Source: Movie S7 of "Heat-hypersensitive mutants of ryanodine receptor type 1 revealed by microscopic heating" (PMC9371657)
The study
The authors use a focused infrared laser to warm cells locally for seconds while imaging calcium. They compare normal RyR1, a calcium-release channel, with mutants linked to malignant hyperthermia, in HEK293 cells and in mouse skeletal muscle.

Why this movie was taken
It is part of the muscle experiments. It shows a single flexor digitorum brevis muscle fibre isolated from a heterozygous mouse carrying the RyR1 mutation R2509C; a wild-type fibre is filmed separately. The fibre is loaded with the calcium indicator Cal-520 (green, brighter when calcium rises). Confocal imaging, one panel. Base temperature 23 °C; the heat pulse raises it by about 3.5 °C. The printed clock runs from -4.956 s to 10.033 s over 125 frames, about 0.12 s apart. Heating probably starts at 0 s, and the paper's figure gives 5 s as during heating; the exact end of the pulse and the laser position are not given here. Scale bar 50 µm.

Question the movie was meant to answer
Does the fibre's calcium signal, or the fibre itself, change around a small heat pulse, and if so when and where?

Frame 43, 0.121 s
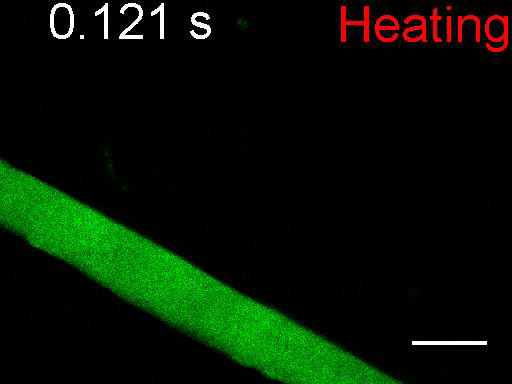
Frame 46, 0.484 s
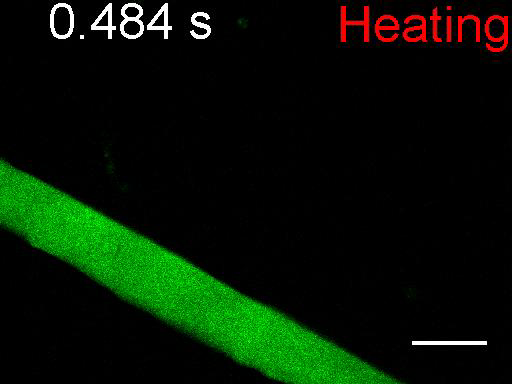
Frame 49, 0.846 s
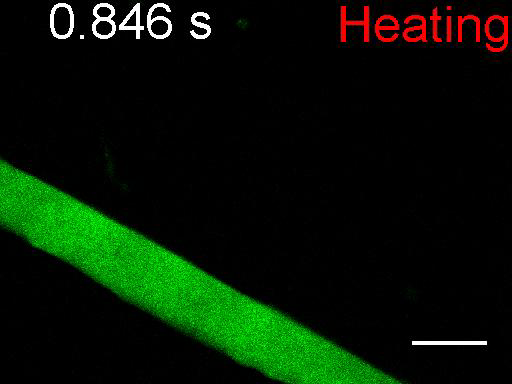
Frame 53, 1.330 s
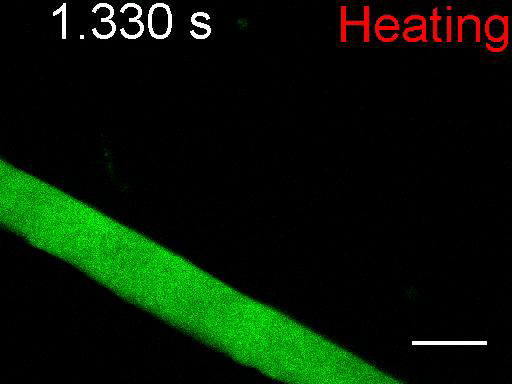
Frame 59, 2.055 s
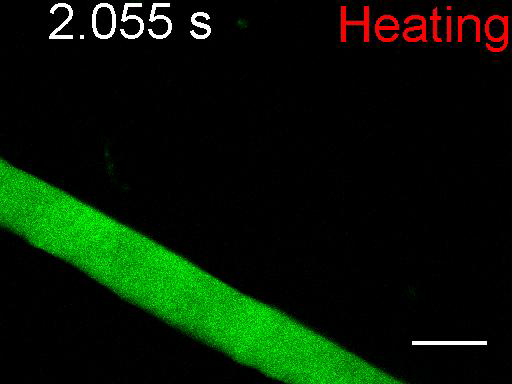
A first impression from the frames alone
Mild warming alone raises cytosolic calcium throughout the fibre, for as long as the heat lasts and reversibly. Cal-520 is steady for 5 s, about 2% above baseline at 0.000 s and 5% at 0.121 s, then climbs to about 29% at the end of heating and falls as soon as it stops, to about 9% by 6.769 s. No spark, wave, twitch or post-heat rebound is visible. It is established that malignant hyperthermia mutations make RyR1 leakier. Inference: about 3.5 °C, starting well below body temperature, shifts the mixed mutant and normal channels to a leakier state that depends on continued warmth. If so, heat made by a muscle could feed back on its own calcium release. The wild-type fibre described in the notes dims instead, so a general dye brightening with heat is unlikely, but that is one fibre of each kind.

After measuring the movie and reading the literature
Slight warming raises calcium in malignant-hyperthermia muscle fibre
In one filmed mouse muscle fibre carrying a malignant-hyperthermia mutation, warming by about 3.5 °C makes the calcium-dye signal climb along its whole visible length while the heat is on and mostly fall back afterwards, which is what the source paper itself reports and plots.

Malignant hyperthermia follows calcium leak through mutant RyR1 in muscle. The first reader saw calcium rise in one such fibre on mild warming. First, what is missing: no test in this movie, nor in the muscle data I read, blocks RyR1, empties the store or uses a calcium-insensitive dye. The rise is seen; its route in this fibre is inferred.

The rise itself is secure for this one fibre and one pulse. Cal-520 is nearly flat beforehand (SD 0.3%, drift 0.11%/s), is 2% above baseline at 0.000 s and 5% at 0.121 s, reaches 30% at the end of heating, and falls to 9% at 6.769 s and 6% at 10 s. All 14 axial bins gain 27-33%, starting almost together, and all inner depth rings gain 28-31%. Return is incomplete within the movie. The fibre also moves slowly: its upper edge creeps out 2 px and its width grows 2.6%, so 'no twitch' is true only of a fast one. Weak contracture is likely, focus change possible.

Of the muscle movies, 2 of 2 mutant fibres brighten and 2 of 2 wild-type fibres dim, which argues against general dye brightening. Movement cannot give an equal rise deep inside. The paper adds 16 mutant against 18 wild-type fibres and, in HEK cells with another mutation (R164C), bursts that ryanodine and thapsigargin abolish but calcium-free medium does not.

Some evidence cuts the other way. At least one of the 16 mutant traces looks flat. HEK cells carrying the corresponding mutation dim during heating and rise only after it, so the timing differs between muscle and HEK cells. Wild-type muscle averages rise slightly at +9 °C, though the S8 fibre dims. I therefore put RyR1 release at about 85%, and mark the interpretation partly supported; the feedback idea is untested here.

Nothing is left as new. The paper states this result for this movie, appears to show the same fibre in Fig. 6A, plots all fibres with climb and tail in Fig. 6B and compares them in Fig. 6C, and draws the feedback in Fig. 5D. Its SI already mentions contracture and focus drift. The finding is real but is the source paper's own headline, so its value as a lead is very low.

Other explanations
1. Temperature effect on the dye as the whole cause, about 4%. For: warming lowers the Kd of fluo-4 and resting calcium is higher in mutants. Against: 2 of 2 wild-type fibres dim, the climb is slow, the fibre widens. A partial contribution is not excluded; no insensitive dye was used.
2. Movement or focus change, about 3%. For: 2 px edge shift, outer ring overshoot, SI mentions focus drift from contracture. Against: all inner rings rise equally and width changes 2.6%.
3. Calcium entry or altered uptake instead of release, about 7%. For: store-operated entry is enhanced in these fibres; not tested in muscle. Against: R164C HEK bursts persist without outside calcium.
4. Infrared scatter or display scaling, below 1%: background barely changes and wild-type fibres dim.

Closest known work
Nearest: PMC9371657 (source, opened): same fibre, same rise, same mechanism and feedback. Nothing in the finding is left as new; only the edge-motion number is mine, and contracture is already described there.
PMC8277899 (opened, selected passages): same R2509C mouse and Cal-520 FDB cells; the single-cell trigger in those passages is anaesthetic, not a heat pulse.
PMC10591409 (opened, keyword passages): rapid heating shortens myofibrils; about filaments, not calcium release.
PMC5560802 (abstract only): heat raises muscle calcium via the ryanodine receptor in C. elegans.

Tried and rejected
- Travelling wave: onsets agree within one frame.
- Sparks: nothing convincing, detection limit not established.
- Saturation, repeats, infrared background: negligible in S7.
- Debris as calcium-insensitive control: only S9 usable; dims 12-41% at +9 °C, mixed with motion and focus.
- Clock: in S6 dimming starts at frame 46, three frames after the label, so sub-0.5 s timing is not compared between movies.
- HEK S1/S2: remeasured with a background-subtracted mask; S1 dims, S2 not usable.

